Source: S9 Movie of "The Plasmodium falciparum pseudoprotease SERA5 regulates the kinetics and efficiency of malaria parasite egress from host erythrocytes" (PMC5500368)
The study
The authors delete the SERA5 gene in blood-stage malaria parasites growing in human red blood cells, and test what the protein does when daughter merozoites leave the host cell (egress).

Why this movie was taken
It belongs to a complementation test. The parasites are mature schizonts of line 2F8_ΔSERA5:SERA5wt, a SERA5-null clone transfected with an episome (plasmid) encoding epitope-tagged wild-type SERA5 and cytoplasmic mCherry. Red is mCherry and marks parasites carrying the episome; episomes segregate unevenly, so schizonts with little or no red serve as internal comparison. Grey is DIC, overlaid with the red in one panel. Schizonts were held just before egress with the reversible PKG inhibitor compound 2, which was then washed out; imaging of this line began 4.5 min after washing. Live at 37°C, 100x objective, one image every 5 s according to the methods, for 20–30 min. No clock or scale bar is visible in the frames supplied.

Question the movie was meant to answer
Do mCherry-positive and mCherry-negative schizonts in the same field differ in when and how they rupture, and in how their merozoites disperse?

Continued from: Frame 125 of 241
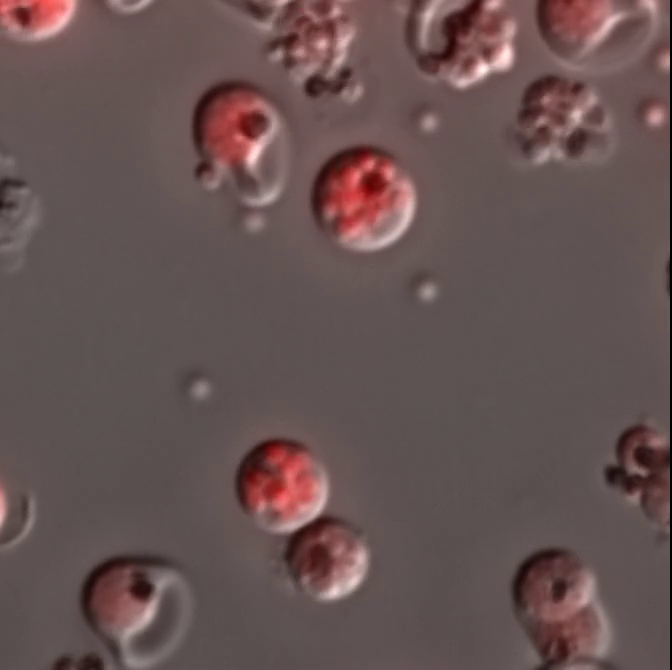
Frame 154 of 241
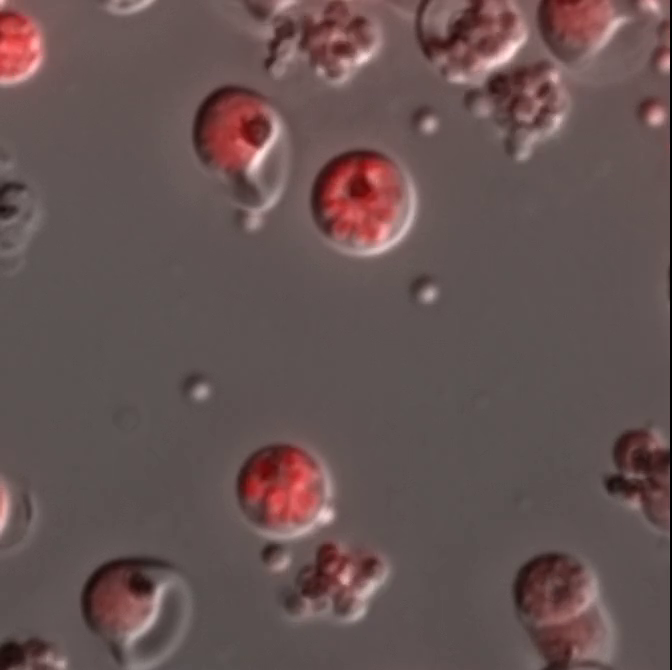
The weakly labelled schizont attached to the second positive one now ruptures, and its merozoites stay together. About a minute after it rounded, as the merozoites inside grow distinct, its outline gives way within one 5 s step, leaving a knobbly cluster with a few loose bodies beside it. Most daughters then remain joined for at least 95 s, changing shape like a flexible raft. The host barrier has therefore opened, confirming that a membrane still enclosed this parasite, while residual adhesion or membrane remnants probably tether the daughters. The touching strongly positive schizont, rounded for more than eight minutes, remains closed under the same conditions, fitting a shorter rounded phase and poorer dispersal at low episome load. However, the cluster carries visible mCherry, roughly two fifths of its neighbour's, so it is not a clean null.

The upper-edge schizont rounds as its granules spread into the clear host lobe, and a strongly positive schizont at the opposite edge also becomes round and granular. Both resemble the rosette cell's earlier change and probably mark vacuole breakdown before host rupture. The rosette cell's merozoites rearrange around haemozoin but stay enclosed. Both older clusters persist, so tethering lasts minutes.

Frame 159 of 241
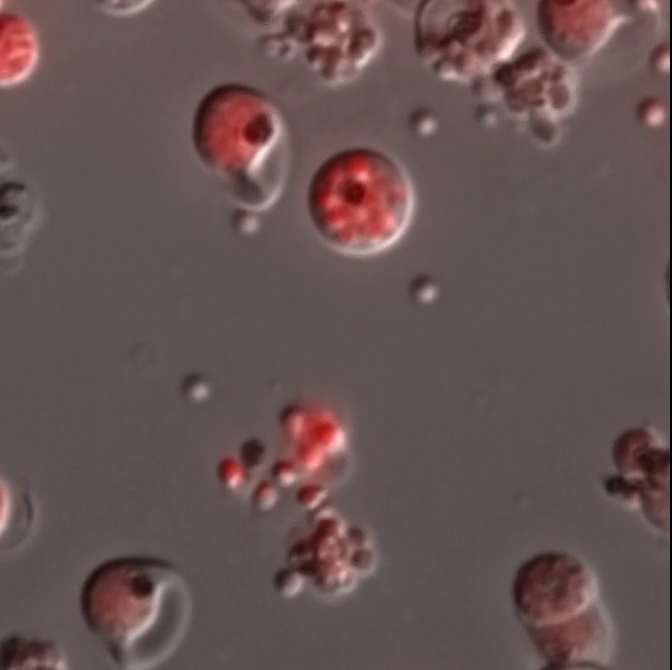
The second strongly mCherry-positive schizont ruptures, giving the first strongly labelled egress seen in full view, and its merozoites separate far better than those of low-label cells. The round host is still closed at one time point. Five seconds later its outline has gone, and separate mCherry-bearing merozoites lie beyond its former edge around a dark body, probably haemozoin. Such speed suggests that merozoites already freed from the vacuole were held only by the red cell membrane, with stored membrane tension or internal pressure probably helping to throw them outward. A bright, partly out-of-focus group still sits together after about 5 s, so dispersal is not yet complete.

The neighbouring cluster, released earlier, is nudged and rearranged but stays joined, so both outcomes occur side by side. This schizont ruptured about nine minutes after its rounding was noted, fitting later but cleaner egress with more episome. The rosette cell remains closed, and the two older clusters nearer the upper edge are still tethered.

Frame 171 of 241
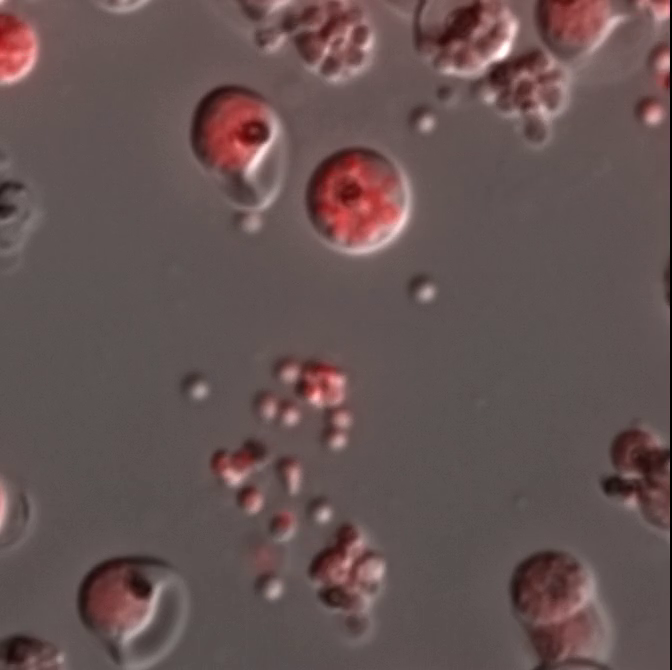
The merozoites of the ruptured, strongly mCherry-positive schizont finish most of their separation within about 30 s, then nearly stop. The bright group sheds several daughters, and singles and pairs end up across nearly two host-cell widths with clear medium between them. Little movement follows for another 30 s, so the outward push was brief; the freed merozoites probably now rest on the coverslip, nudged mainly by Brownian motion and flow. Dispersal is incomplete: a tight knot remains, and a few daughters stay beside the dark haemozoin body. Even with a high episome load, then, some adhesion or membrane remnants may persist.

The neighbouring low-label cluster turns and bends over the same minute but keeps most merozoites joined. The contrast in dispersal therefore outlasts the moment of rupture, although it is one pair of cells.

The rosette schizont remains closed and round while its merozoites shift around haemozoin, leaving a clear patch near the host membrane. That mobility supports an already opened vacuole, with the red cell membrane as the remaining barrier.

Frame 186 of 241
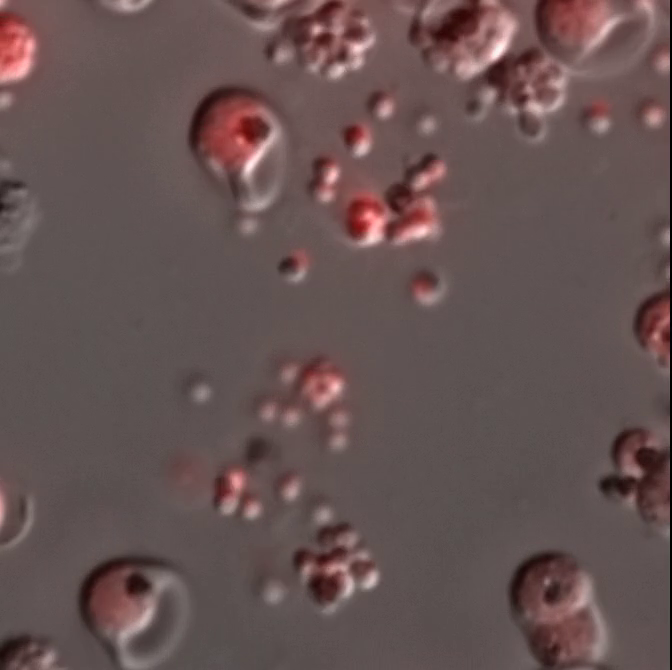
The rosette schizont finally completes egress, the second strongly mCherry-positive rupture in full view, and its merozoites also separate. About 20 s into the interval its round host opens on one side: merozoites bulge out there while the opposite curve of the membrane is still in place, and 5 s later the outline has gone. This comes about ten minutes after its merozoites were seen loosening. It fits a vacuole that opened early inside a red cell membrane that held, then failed at one place first.

Separation is slower than in the previous positive cell. Daughters at first stay near the old host footprint, form a loose, shifting network around dark haemozoin, then become singles, pairs and small groups over about a minute. A pale body just beside the burst barely moves during most of this, so flow alone is unlikely; weak contacts probably give way one by one. A bright knot and an elongated group remain.

The older low-label clusters bend but stay joined, strengthening the dispersal difference. Timing is less tidy: the weakly labelled lone schizont and a strongly positive one are both still intact, so episome load alone does not set when a cell ruptures.

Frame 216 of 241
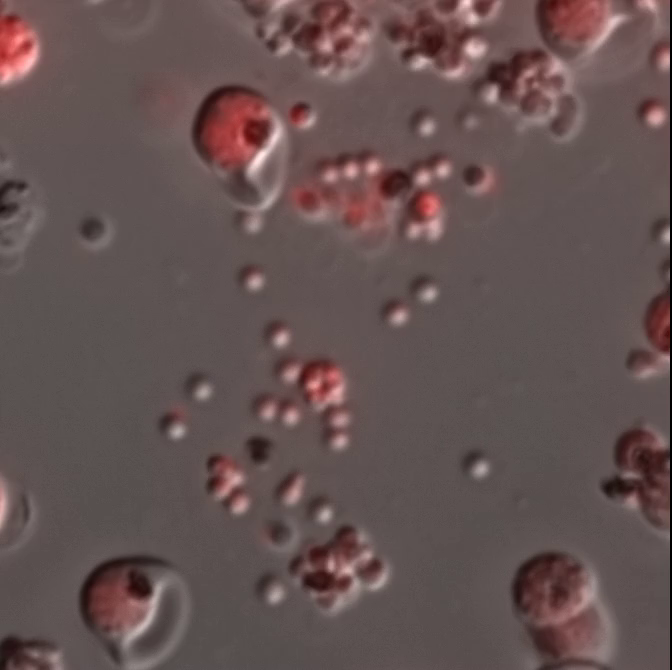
The upper-edge schizont that rounded about four minutes ago now ruptures, and its merozoites stay together. Midway through the interval its host outline and clear lobe give way within about 10 s to a knobbly cluster around dark haemozoin, with one smooth body larger than a merozoite still attached. The cluster loosens slightly but sheds few daughters. Its mCherry is modest, so it joins the low-label cells that open both barriers but disperse poorly.

The rosette cell's strongly labelled merozoites keep rearranging. Over 150 s the knot unfolds into chains, folds back into clumps and then spreads into rows and singles, while haemozoin stays put. Such reversible rearrangement suggests weak, breakable contacts between merozoites rather than a containing membrane, although membrane strands could contribute. The older low-label clusters only flex.

The upper, weakly labelled paired cell stays closed and shows no progress towards egress: its switch from a ring-like centre to granules accompanies a shift of focus across the field, and it has looked granular at that focus before. The lone weakly labelled schizont and its strongly positive counterpart also remain closed, so rupture timing still overlaps between labels.

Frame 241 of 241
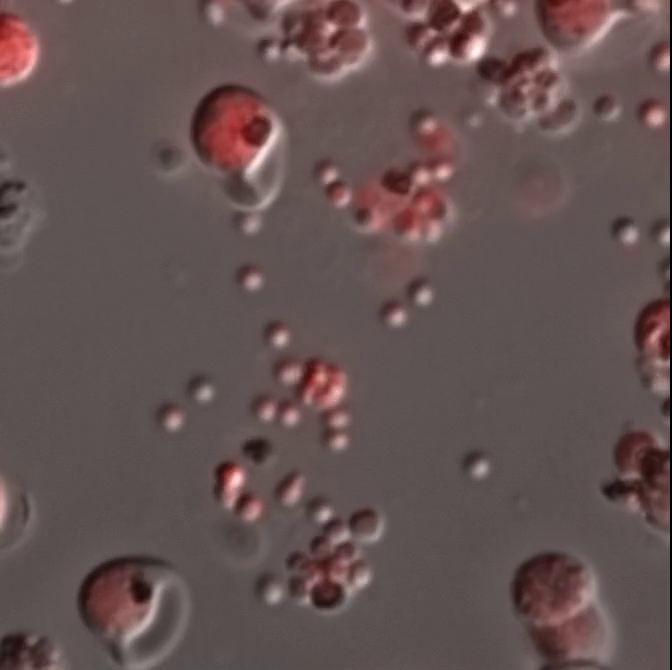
No further host cell visibly ruptures in these 125 s, and the freed merozoites mainly rearrange. The rosette cell's strongly labelled daughters gather beside the haemozoin, swing around it and clump again on its other side, while several neighbours stay put, probably resting on the coverslip. Their spreading was therefore reversible. The mobile group behaves like a weakly joined chain lifting in and out of focus, so labelled merozoites can stay tethered too.

The second positive schizont's singles hold their spacing around a small knot. The low-label cluster beside them opens slightly but stays joined, as do the upper clusters. The weakly labelled paired cell is unchanged and closed.

Overall, in cells seen whole, strong mCherry goes with a rounded, closed phase of nine to ten minutes and better, though incomplete, dispersal; weakly labelled cells burst within about a minute of rounding, or with no clear rounded phase, and stay clumped. That fits SERA5 restraining rupture and aiding separation, but cells are few, and the weakly labelled lone schizont and its strongly positive counterpart both end intact.

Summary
A schizont must breach its vacuole membrane and then its red cell membrane. In earlier work, PKG restarts this cascade through SUB1, which cleaves SERA5 (PMC8167364). Times run from frame 1, about 4.5 min after washout, at a nominal 5 s per frame. Two small, weakly labelled edge cells broke down at about 2.7 and 5.2 min, losing most of their mCherry at once and leaving grey remnants, probably by lysis. By about 4 min, two strongly mCherry-positive schizonts had rounded, with merozoites loosening inside a closed host, probably after vacuole breakdown. A bright edge schizont burst at about 4.3 min into separate labelled merozoites. The faintly labelled round schizont ruptured at 7.1 min, the doubly infected oval cell at 10.2 min and the weakly labelled attached schizont at 11.2 min; all left clusters. The two rounded positive schizonts ruptured at 13.1 and 14.5 min, releasing many single merozoites alongside persistent knots. A modestly labelled schizont, rounded for about four minutes, ruptured at 16.7 min into a cluster. Several schizonts of both label classes remained closed at 20 min.

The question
Partly. Dispersal differs most clearly: weakly labelled merozoites stay joined for minutes (frames 99, 154, 241), while strongly labelled ones mostly separate, though incompletely (158–171, 175–241). The adjacent pair makes the best comparison. Rupture manner also differs. Both fully viewed positive cells stayed rounded and closed for nine to ten minutes (50–158 and 50–175), the attached weak cell for about one (124–135), and the round faint cell showed no clear rounded phase (85–86). Each burst itself took only 5–10 s. Time since washout is less clear, because a bright edge cell burst early (52), a modestly labelled cell burst last (201), and both classes include cells intact at the end. The authors' companion movies support a specific rescue: bright schizonts carrying cleavage-defective SERA5 (S10) stay largely clumped, as do many in the null clone (S4). Few cells ruptured here and some "low" cells carry visible mCherry.

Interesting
1. mCherry disappears within seconds from three parasites as their host cells fail: two weakly labelled edge cells (32–33 and 62–65) and the compact partner in the oval cell (123–124). Merozoites released elsewhere keep their label, so these parasites probably lysed, perhaps because they were immature. Moderately sure for the oval cell, less so at the edge; a merozoite membrane marker and a dye that enters leaky parasites would test it. Such cells should not be counted as egress.

2. The weakly labelled attached schizont lost its clear host lobe and grew a ragged fringe by 4 min, yet stayed enclosed, snapped round in about 10 s at 10.2 min and burst a minute later. Part of its red cell membrane may have failed before its vacuole, reversing the usual order (PMC11731718). Low confidence; label the two membranes separately and add a dye that enters leaky red cells.

3. Clusters bend, unfold into chains and clump again, even among bright merozoites. This suggests flexible tethers or weak adhesion. I am confident of the movement but not of its cause; membrane labelling or electron microscopy could reveal strands, and gentle shear or added protease could test adhesion.

